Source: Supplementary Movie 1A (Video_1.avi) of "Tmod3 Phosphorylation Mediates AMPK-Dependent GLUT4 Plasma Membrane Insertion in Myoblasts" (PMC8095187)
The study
The authors use cultured rat L6 myoblasts to test whether tropomodulin 3 (Tmod3), a protein that caps actin filaments, has a role in how the energy sensor AMPK affects the actin cytoskeleton, delivery of the glucose transporter GLUT4 to the cell surface, and glucose uptake. AMPK is activated with the drug AICAR.

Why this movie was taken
It is the unstimulated control (label "Scrambled-Control"). The cells carry a scrambled control shRNA, so Tmod3 is not knocked down, were serum starved for 2 h and get no AICAR. Companion movies show AICAR treatment and Tmod3 knockdown. The cells stably express Lifeact-tdTomato, which labels F-actin (white on black). Single panel, live TIRF microscopy, which sees only about 200 nm next to the coverslip. One frame every 15 s for 30 min (121 frames). Scale bar 10 µm. The white square marks a representative measurement region, about 5 x 5 µm, across a cell's edge.

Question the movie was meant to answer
How does F-actin near the coverslip, at the cell edge and in the ventral region, behave over 30 min without stimulation?

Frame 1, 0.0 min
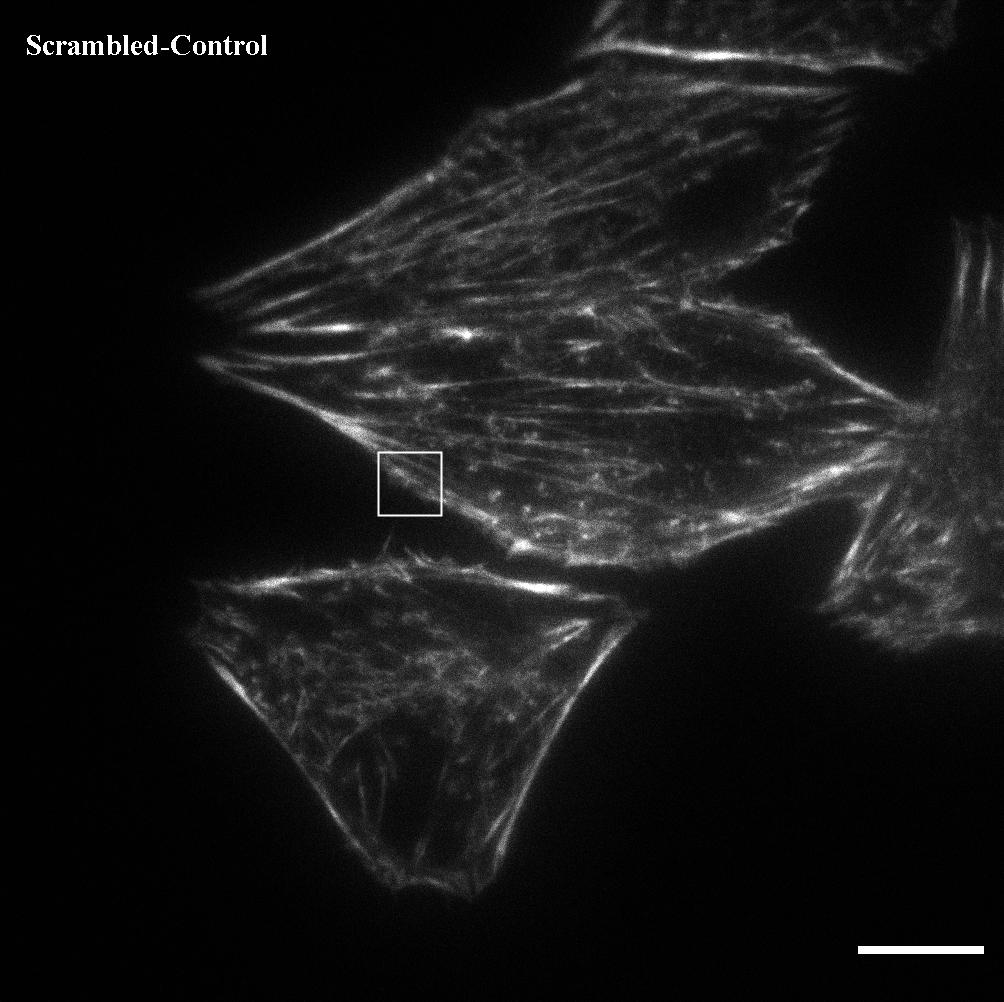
These L6 myoblasts hold themselves to the coverslip with an actin cytoskeleton that both bears tension and, beneath the membrane, lies in the path of GLUT4 vesicles heading for the surface. Filaments normally turn over by adding and losing subunits at their ends; Tmod3 caps the slow-growing pointed ends, slowing exchange there. In muscle cells, AMPK activation promotes GLUT4 delivery and glucose uptake, and the study asks whether actin remodelling through Tmod3 is part of that route. Here Tmod3 is intact and AICAR absent, so the movie sets the resting baseline.

Lifeact shows several F-actin pools within the ventral 200 nm. Thick bundles line the straight or gently curved edges and converge at pointed corners, as expected of contractile arcs strung between adhesions, although adhesions are unlabelled. Thinner, roughly parallel stress fibres run along the long axis of the two spindle-shaped cells, while the triangular cell has a more tangled ventral mesh. Small puncta between fibres could be endocytic or podosome-like actin. Short spikes, probably filopodia or retraction fibres, project from the triangular cell's upper edge, but no cell shows a broad lamellipodium. The measured edge is a smooth bundle, suggesting a spread, tensed, weakly protrusive state; its turnover cannot be judged from one frame.

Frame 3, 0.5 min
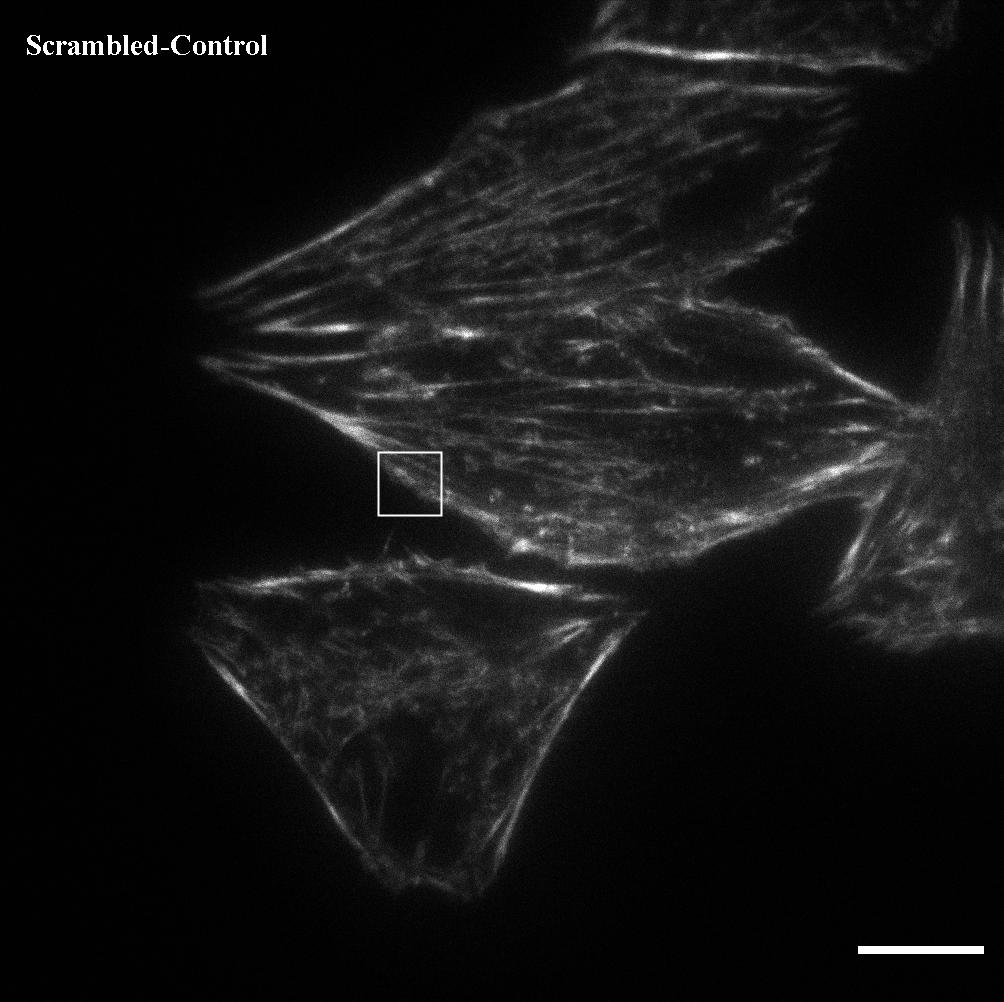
The resting myoblasts keep their load-bearing actin in place while smaller actin assemblies turn over around it. Over 30 s the edge bundles, converging tips and long stress fibres hold their positions, and the measured edge neither advances nor retracts visibly. This fits crosslinked, tensed bundles, whose subunits could still be exchanging unseen, since Lifeact shows the structure and not the flux through it.

The puncta are less stable. In the lower spindle-shaped cell, one appears between the fibres toward the cell's right-hand tip within the first 15 s and is still there at 30 s, while several along its bulging lower margin fade. Brief Arp2/3-driven patches at endocytic sites or on vesicles could behave this way; podosomes usually last minutes, so that reading is weaker for the puncta that changed. Vertical movement through the TIRF layer could also make them come and go. The fine ventral mesh dims too, but Lifeact signal drops by about 13% across all the cells together, which points to illumination or focus and not to F-actin loss.

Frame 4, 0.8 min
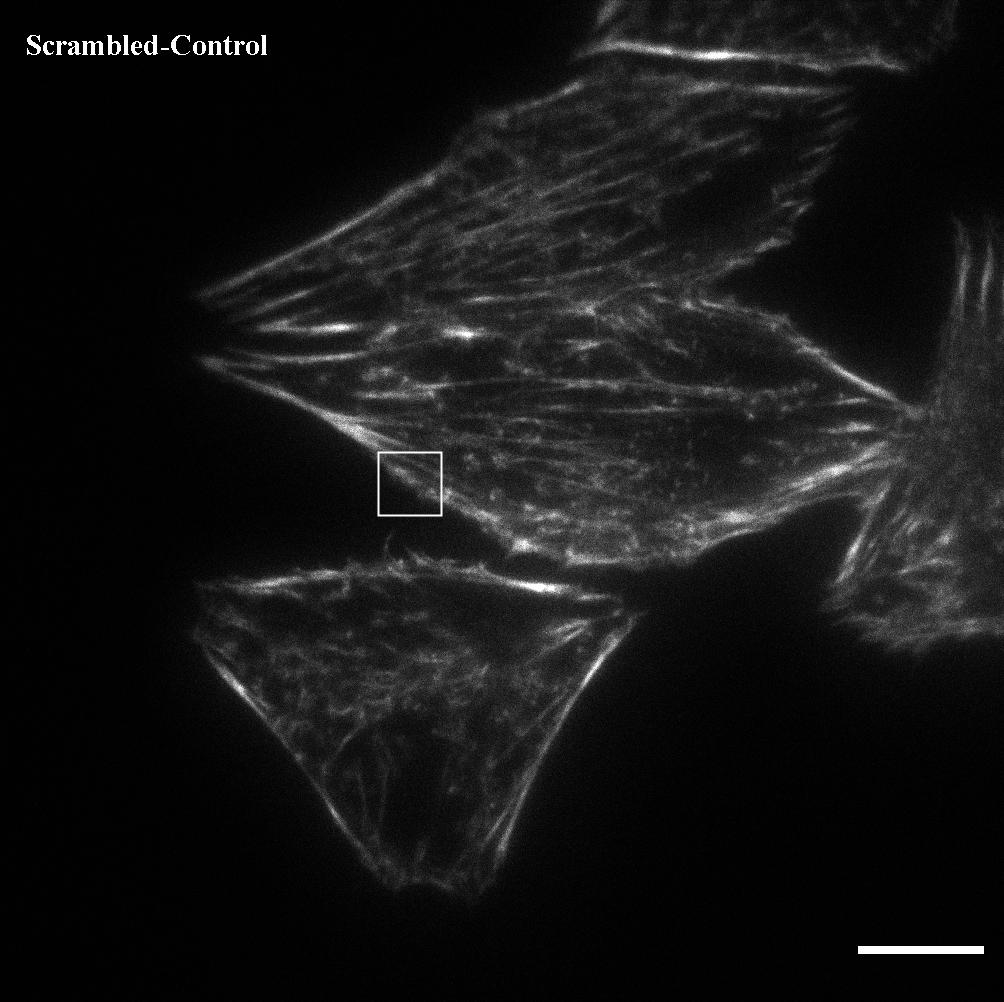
The myoblasts continue to recycle small actin assemblies within a largely fixed tensile frame. The punctum that appeared near the right-hand tip of the lower spindle-shaped cell has now almost vanished, so it was visible for well under a minute. That favours a brief actin patch at an endocytic site or on a vesicle over a podosome, although lifting out of the TIRF layer would look the same.

Along that cell's bulging lower margin, a short strut running inward from the edge has faded while the edge bundle beside it remains, so the cortical mesh is probably rearranging locally by filament disassembly or sliding. The long stress fibres and the measured edge keep their positions, with no net protrusion or retraction.

On the triangular cell's upper edge, one fine projection has gone from nearly straight to hooked. A thin, flexible filopodium or retraction fibre with a free tip could bend this way without actin growth.

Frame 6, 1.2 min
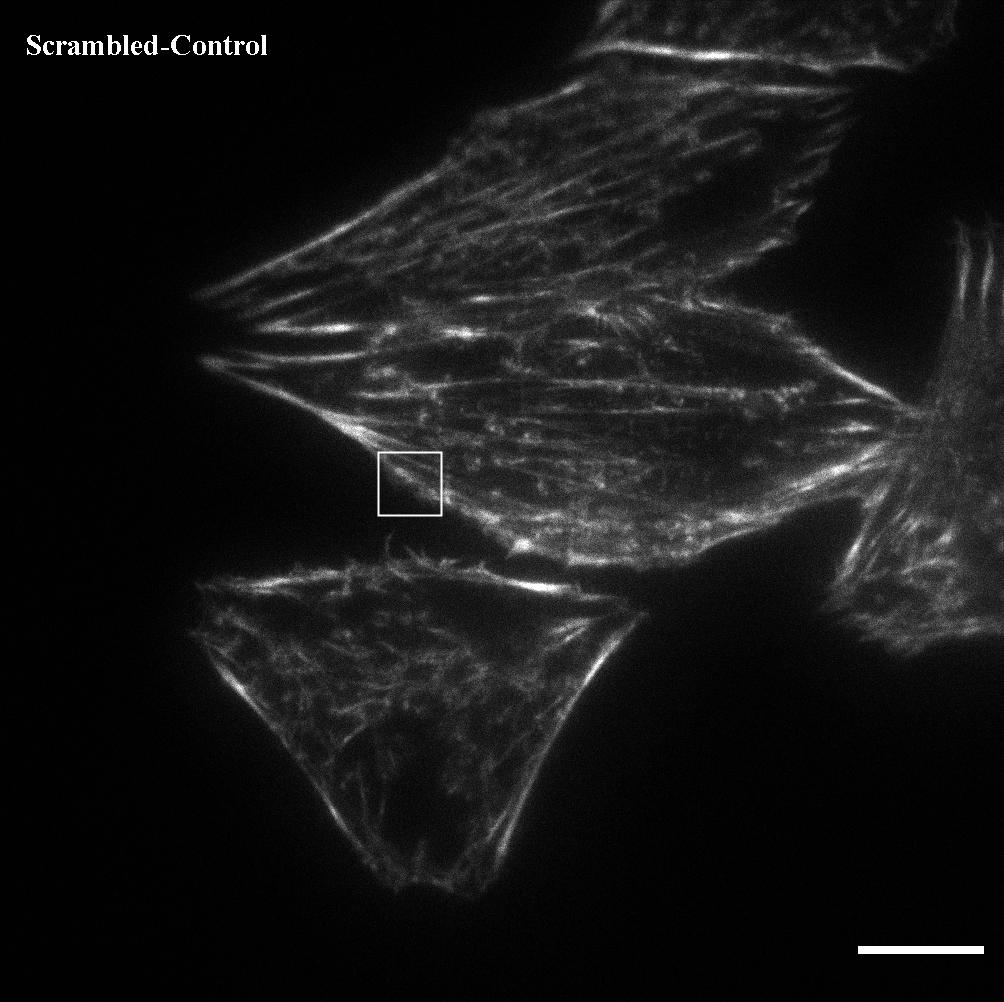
The myoblasts are now remodelling the fine actin links between their bundles, while the bundles themselves hold. In the lower spindle-shaped cell, a thin oblique fibre joined the tangled actin near the upper margin to the long central stress fibre. It becomes discontinuous within 15 s and is reduced to short pieces by 1.2 min, while the central fibre stays straight and unbroken. Severing by cofilin or pulling apart by myosin II could do this, but part of the fibre may simply have lifted out of the TIRF layer. Because the central fibre does not shift, the link probably carried little of its load.

In the triangular cell, short filaments of the ventral mesh change arrangement between its stable edge bundles, as expected of less crosslinked, faster-exchanging actin. Its hooked projection persists, so the bend was not a momentary flicker. The measured edge shows no clear net advance or retraction.

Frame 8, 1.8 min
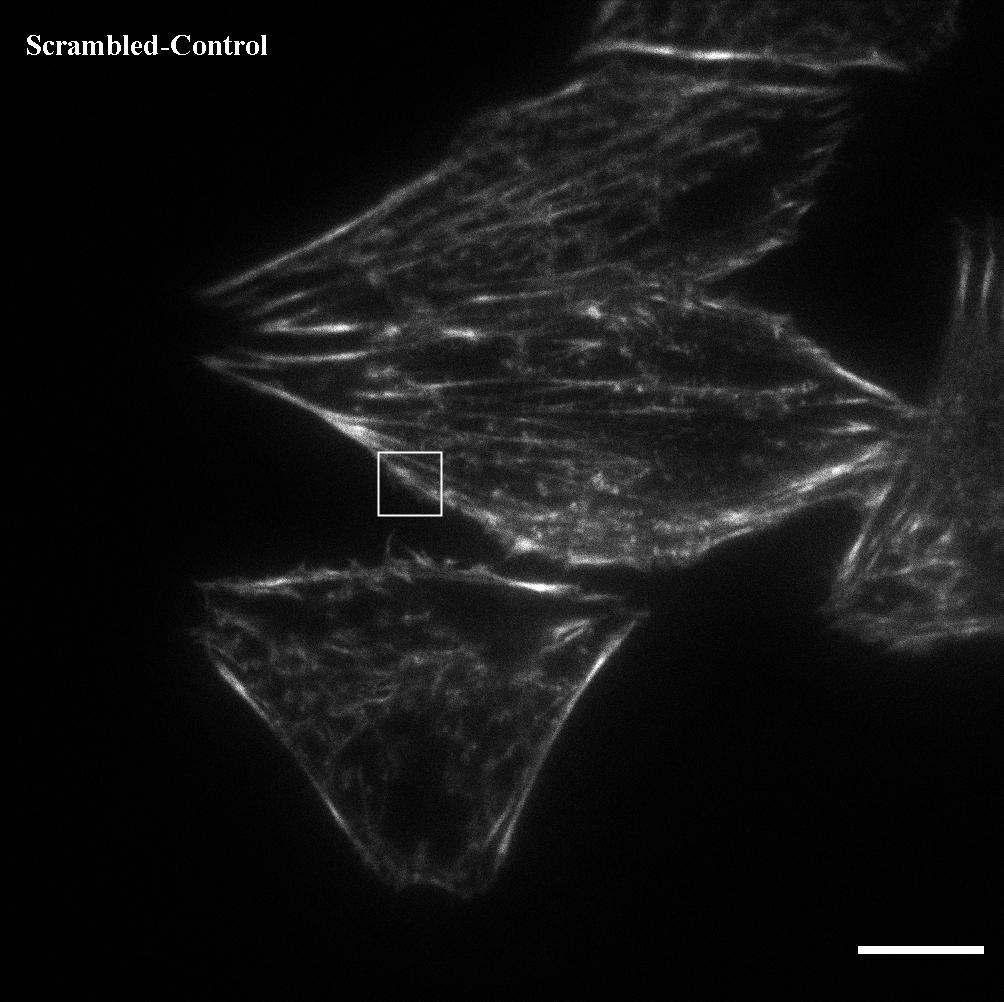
The myoblasts keep redistributing small actin assemblies along the ventral membrane while the tensile bundles stay put. In the lower spindle-shaped cell, a small group of puncta between the fibres above the bulging margin brightens over 30 s into a compact cluster, while several puncta nearer the measured edge fade. This unsynchronised gain and loss fits local Arp2/3-driven assembly and disassembly at endocytic sites or vesicles better than a cell-wide response, though membrane moving closer to the coverslip could also brighten a cluster.

Near that cell's upper margin, the fan of short filaments thins, but the bright focus at its base persists. The focus may be a more crosslinked or adhesion-linked node whose attached filaments are disassembling; slight defocus could contribute.

The triangular cell's hooked projection has straightened again without obvious growth, which supports a flexible, free-tipped process. The measured edge holds its position, so any actin exchange there is producing no visible net protrusion or retraction.

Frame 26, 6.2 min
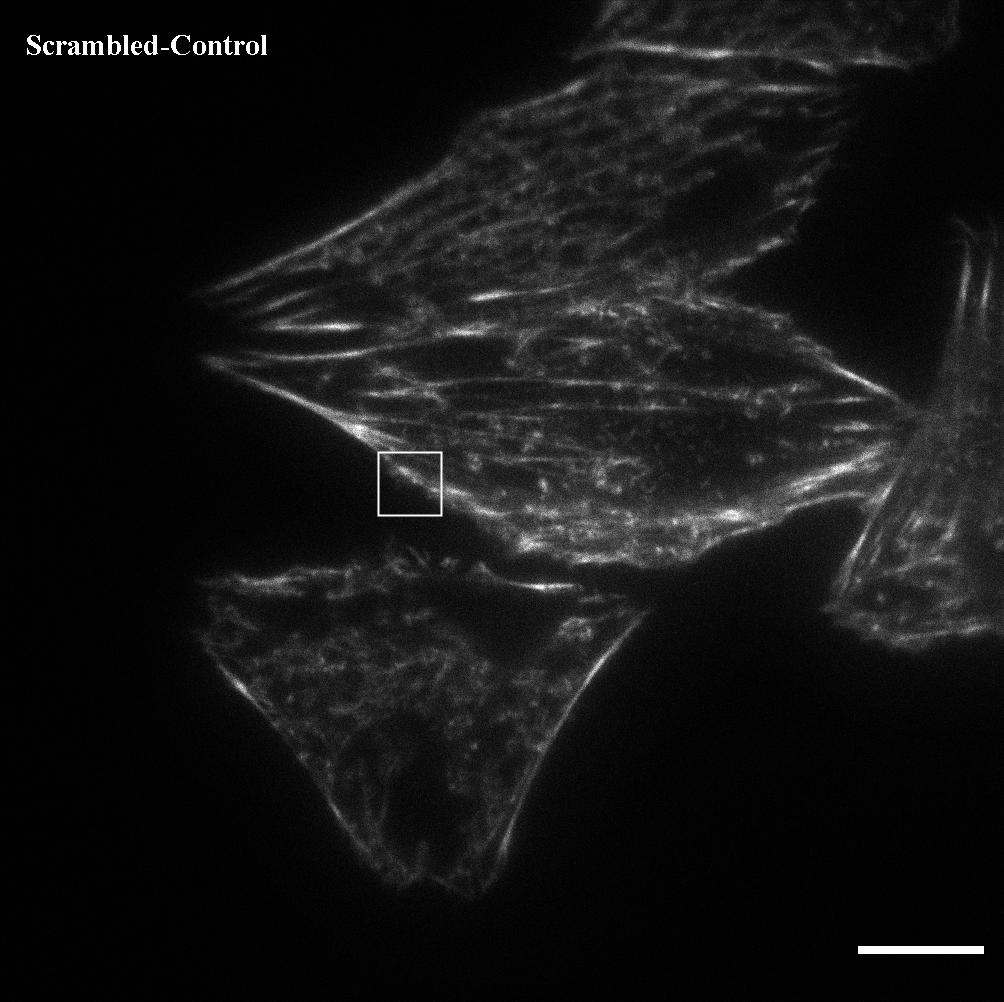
Over these minutes the myoblasts have rebuilt much of their fine actin and weakened some of their bundles, while the main anchoring tips of the spindle-shaped cells hardly change. In the triangular cell, the smooth bundle along the upper edge has thinned and broken in its middle, with short spikes coming and going there. Its right-hand segment is still the brightest part but has lost about a third of its actin relative to the rest of the field. That suggests disassembly or loss of crosslinking and tension along the bundle, with other bundles still keeping the cell spread.

In the lower spindle-shaped cell, the bright focus near the upper margin has dispersed into a tangle of short filaments, so it was not a durable node. The compact cluster of puncta also faded, and new, separate puncta stood out in the same region by about 6 min, consistent with repeated local actin assembly. Thin ventral fibres have weakened, but the two long central ones persist. The measured edge does not protrude; its bundle brightens and shifts inward by about 0.3 µm. At the partly visible right-hand cell, the bright outer strand of its upper extension has drawn in by about 1 µm. Without AICAR, then, resting actin is already remodelling.

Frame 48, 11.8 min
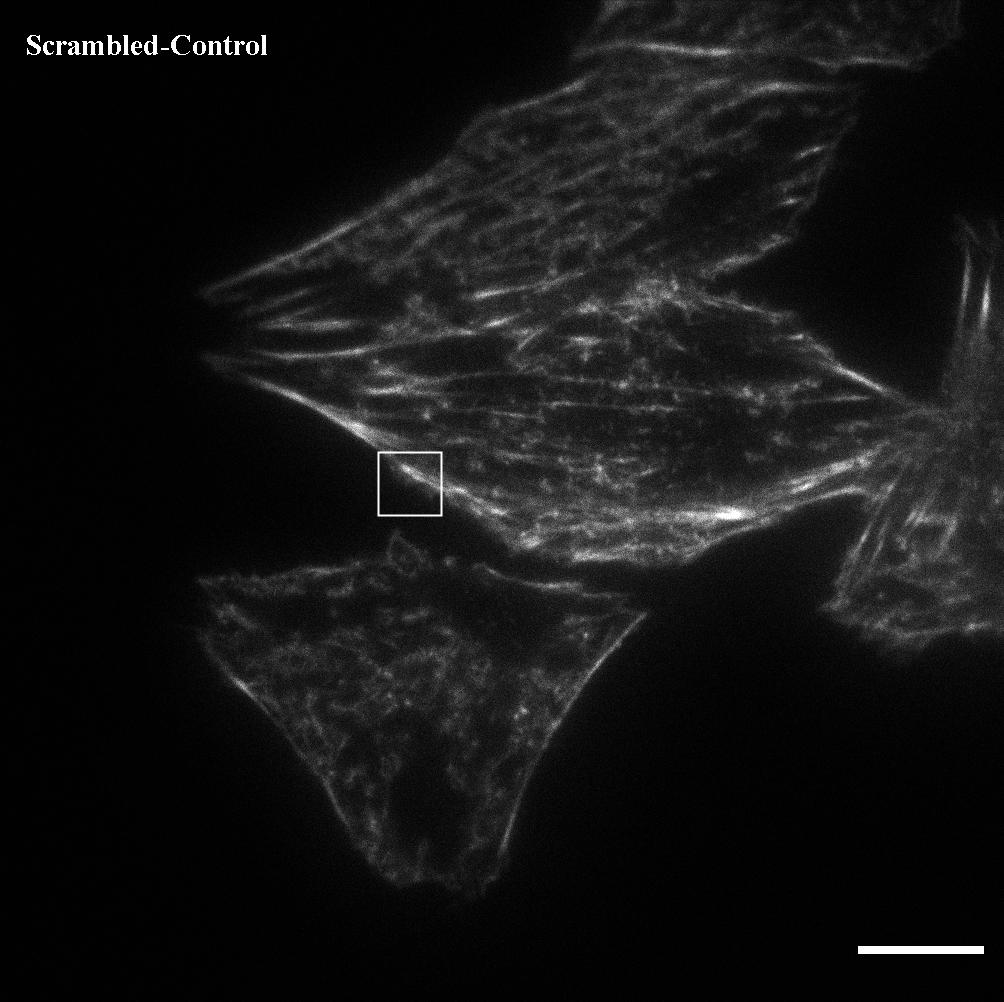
The resting myoblasts are shifting F-actin between local sites while keeping their spread shape. Where the lower spindle-shaped cell borders its upper neighbour, a dense tuft with short radiating filaments has formed by 10 min and persists to 11.8 min, becoming looser. Its lifetime of almost 2 min and its spread suggest a patch of branched, probably Arp2/3-driven actin, such as a small ruffle or contact-site assembly, rather than an endocytic punctum. Which of the two cells built it cannot be told here.

In the same cell, the inner bundle along the bulging margin is brighter and more continuous, probably through bundling and myosin tension. The triangular cell's right-hand upper bundle continues to fade instead. The flexible projection beside it has become one side of a small, closed, pointed outline, so membrane has probably spread out around it as a small protrusion. Bleaching alone would not produce these opposite changes. The measured edge keeps drawing in slowly, now about 0.6 µm from its start, and its bundle has become brighter and narrower, as expected if myosin tension gathers filaments into it. The right-hand cell's outer upper strand has withdrawn about 2.5 µm. Baseline remodelling thus includes slow retraction.

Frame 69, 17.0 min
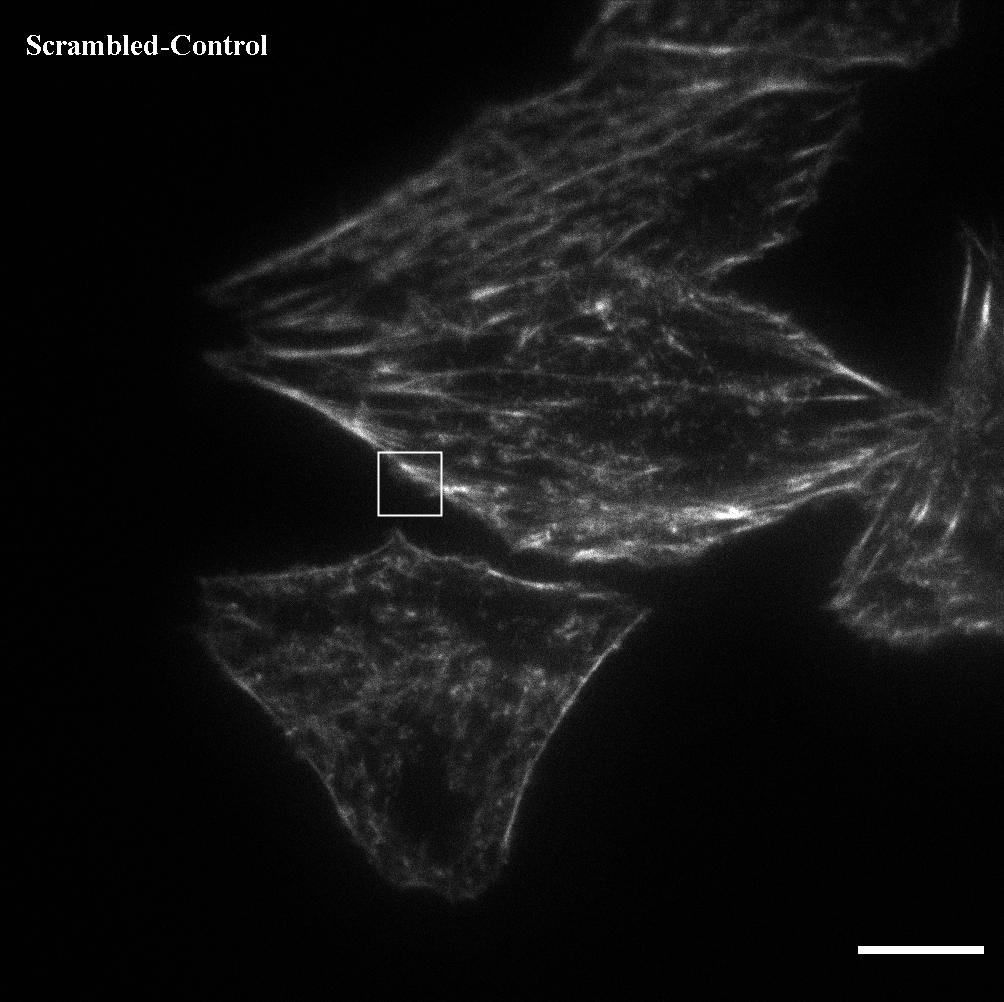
The triangular cell has rebuilt a tensed upper edge, so its earlier bundle loss was partly reversible. The small closed outline has become a solid point by 15.2 min, with its tip in nearly the same place and smooth inward-curving arcs on both sides; the right-hand bundle has brightened again. Arcs pinned at a point are typical of myosin tension between adhesions [PMC8391736], so the outline was probably a small protrusion that took hold rather than a passing ruffle, though adhesions are unlabelled. The cell's lower end has also advanced by about 0.6 µm.

The dense tuft between the two spindle-shaped cells broke into compact, shape-changing foci by about 13.8 min; those on the lower cell's side outlasted the rest, and one compact focus there brightens from about 16.5 min. In the upper cell, straight parallel fibres stand out again from a meshwork that had become less aligned, suggesting renewed bundling. The lower cell's upper central fibre is fainter but still continuous, while the lower one has lost much of its middle.

The measured edge keeps its bright bundle and creeps inward, about 0.8 µm in all, without protrusion.

